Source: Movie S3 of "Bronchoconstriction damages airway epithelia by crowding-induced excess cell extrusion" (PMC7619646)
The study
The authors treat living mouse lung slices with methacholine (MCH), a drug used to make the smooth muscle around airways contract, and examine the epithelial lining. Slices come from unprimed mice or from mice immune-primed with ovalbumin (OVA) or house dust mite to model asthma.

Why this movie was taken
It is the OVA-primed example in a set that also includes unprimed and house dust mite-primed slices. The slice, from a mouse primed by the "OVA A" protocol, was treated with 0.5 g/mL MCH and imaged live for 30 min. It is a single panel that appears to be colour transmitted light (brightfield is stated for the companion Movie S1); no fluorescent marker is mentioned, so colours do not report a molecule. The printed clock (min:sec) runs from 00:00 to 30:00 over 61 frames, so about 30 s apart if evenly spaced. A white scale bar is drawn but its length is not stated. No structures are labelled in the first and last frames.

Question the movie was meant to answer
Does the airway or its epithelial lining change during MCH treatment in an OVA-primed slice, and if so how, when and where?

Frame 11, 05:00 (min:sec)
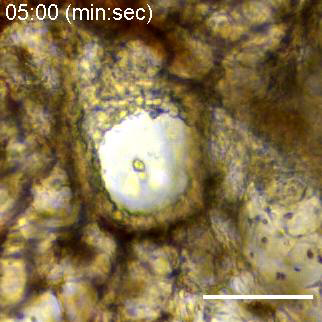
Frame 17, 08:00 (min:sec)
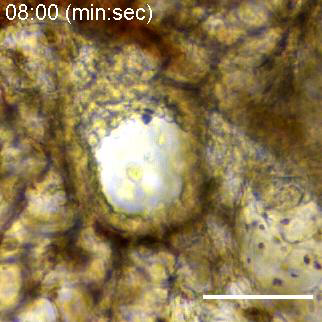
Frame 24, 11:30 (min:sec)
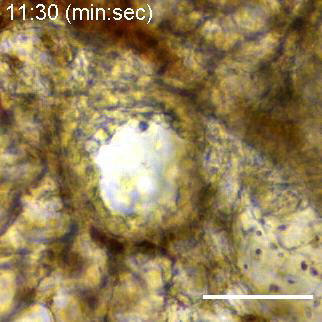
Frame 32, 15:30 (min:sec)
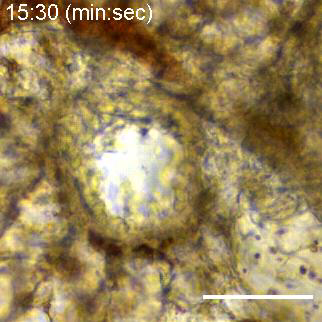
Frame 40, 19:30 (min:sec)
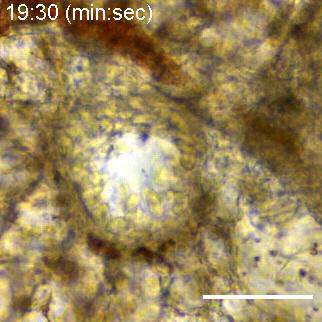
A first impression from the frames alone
The lining fills the lumen while the outer ring hardly narrows. The frames show a broad clear lumen at 03:00 replaced by an almost continuous mosaic of rounded cell profiles by 30:00. The dark side-wall boundary and tissue outside it barely converge. Ring shortening normally predicts a smaller airway outline as well as a smaller lumen, so the mismatch needs another contribution. Inference: cells on a slightly shortened base buckle, bulge, swell, or round up and extrude while resting on the lining. A sloping wall entering focus could give the same view.

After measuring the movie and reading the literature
Airway lining fills view while outer border stays
In one asthma-model lung slice given a constricting drug, lining cells come to cover most of the bright airway opening while the airway's outer border hardly moves, but shifting focus and a single viewing depth mean it cannot be called a true plug.

In asthma the muscle around an airway shortens and the lining cells are squeezed. The first reader saw the lining of this OVA-primed airway fill the opening while the outer boundary barely moved, and asked whether ring shortening is enough.

The tests that would settle this cannot be run here: no depth stack, no muscle label, no vehicle control. What is seen, in one airway of one, is apparent filling in a single view. The bright opening falls from 5387 to 1078 px² between 03:00 and 30:00 at one grey threshold; the loss ranges from 35% to 99% across three. With slice drift removed, the dark outer border converges in none of five clear sectors and reads 0-4 px larger. Tissue tracked 8 px outside the opening loses 39% of enclosed area by 24:30, at 20 px 14%, and at 28-40 px almost none.

Focus speaks against a simple reading. The movie refocuses abruptly at 02:30 and 25:00. The second step alone removes 20% of the opening at one threshold and shifts tissue inward with the same graded shape, about 1.5% beyond the ordinary change. The filled centre stays far brighter than outside tissue, about 192 against 125, so a translucent layer fits better than a solid plug. On the other side, filling continues from 25:00 to 30:00 while sharpness is nearly constant in three of four regions.

Of five other movies, one HDM airway repeats the filling, but it also drifts in focus and its outer ring narrows about 10%. A larger HDM airway shares the graded motion without shrinkage of the opening in the first ten minutes. The single unprimed airway does not fill.

The mismatch needs no unusual contribution. The border is probably the edge with the surrounding lung and not the muscle. Strain maps of mouse slices already show compression in the inner 50 micrometres and stretch just outside. The source reports crowding and cell heights of 196%, and its Fig. S2A-B shows lining filling or detaching inside a smooth muscle ring after methacholine; Fig. S4 shows a scalloped lining in live OVA mice. Main figures could not be opened.

I put crowding and inward bulging, helped by a sloping wall entering focus, at about 60%, and focus or tilt as the main cause at about 30%. The cause is inferred; swelling, extrusion and buckling were not measured. What remains new is only the time course of the outer border in one airway.

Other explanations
1. Focus or tilt is the main cause, with little real occlusion (about 30%). For: the refocus step cuts area 20% at threshold 200 and imitates the ring gradient; blurred yellow patches in the lumen sharpen later; the centre stays bright; S2, the one repeat, also drifts. Against: filling continues in frames 51-61 with near-constant sharpness, though the region above the lumen still changes; blurring does not reopen it. A blur does not truly mimic another depth.
2. Swelling or osmotic volume gain from the very high dose (about 5%). For: visible lining area grows inside a fixed border. Against: unprimed S1 had the same dose and did not fill (1 airway); volume not measured.
3. Extruded cells or mucus fill the lumen (about 5%). For: Fig. S2A shows loose cells inside the ring and the paper counts extrusions. Against: here the profiles look contiguous and advance from the wall, by eye only.
4. Display, bleaching or splice artefact (under 2%). Lumen dims while outside tissue does not.

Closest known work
PMC7619646 (source, opened): nearest; same lumen loss, crowding, doubled cell height, and lining displaced inside an oval muscle ring in Fig. S2A-B; it does not track the outer border over time. PMC4989902 (opened, passages): strain maps of mouse slices under methacholine, compression in the inner 50 micrometres and radial stretch at 50-100 micrometres; epithelium not resolved, lower dose. PMC7960642 (opened, passages): slice model with relatively more axial thickening at the inner wall; no epithelium. PMC7776576 (opened, passages): review, luminal tissue buckles and epithelium is squeezed. PMC10418241 (preprint): tried, not available. Left as new: only the time course of a fixed outer border against a filling view in one airway.

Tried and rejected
Rings about a fixed centre gave an apparent 8-12% widening as the slice drifts across them; redrawn relative to the lumen edge. A single-threshold lumen size: rejected, 35-99% by threshold. Defocus as sufficient cause: weakened by blur controls but not excluded, because a refocus step reproduces the gradient. Whole-field shrinkage: far-field ratio 1.02 over frames 7-50. S2 at one high threshold was uninformative: ratio 1.19 at 180 over frames 1-26, against 0.77 at 140. S6 lumen after 10:00: the mask failed (zero or a few pixels), so not used.

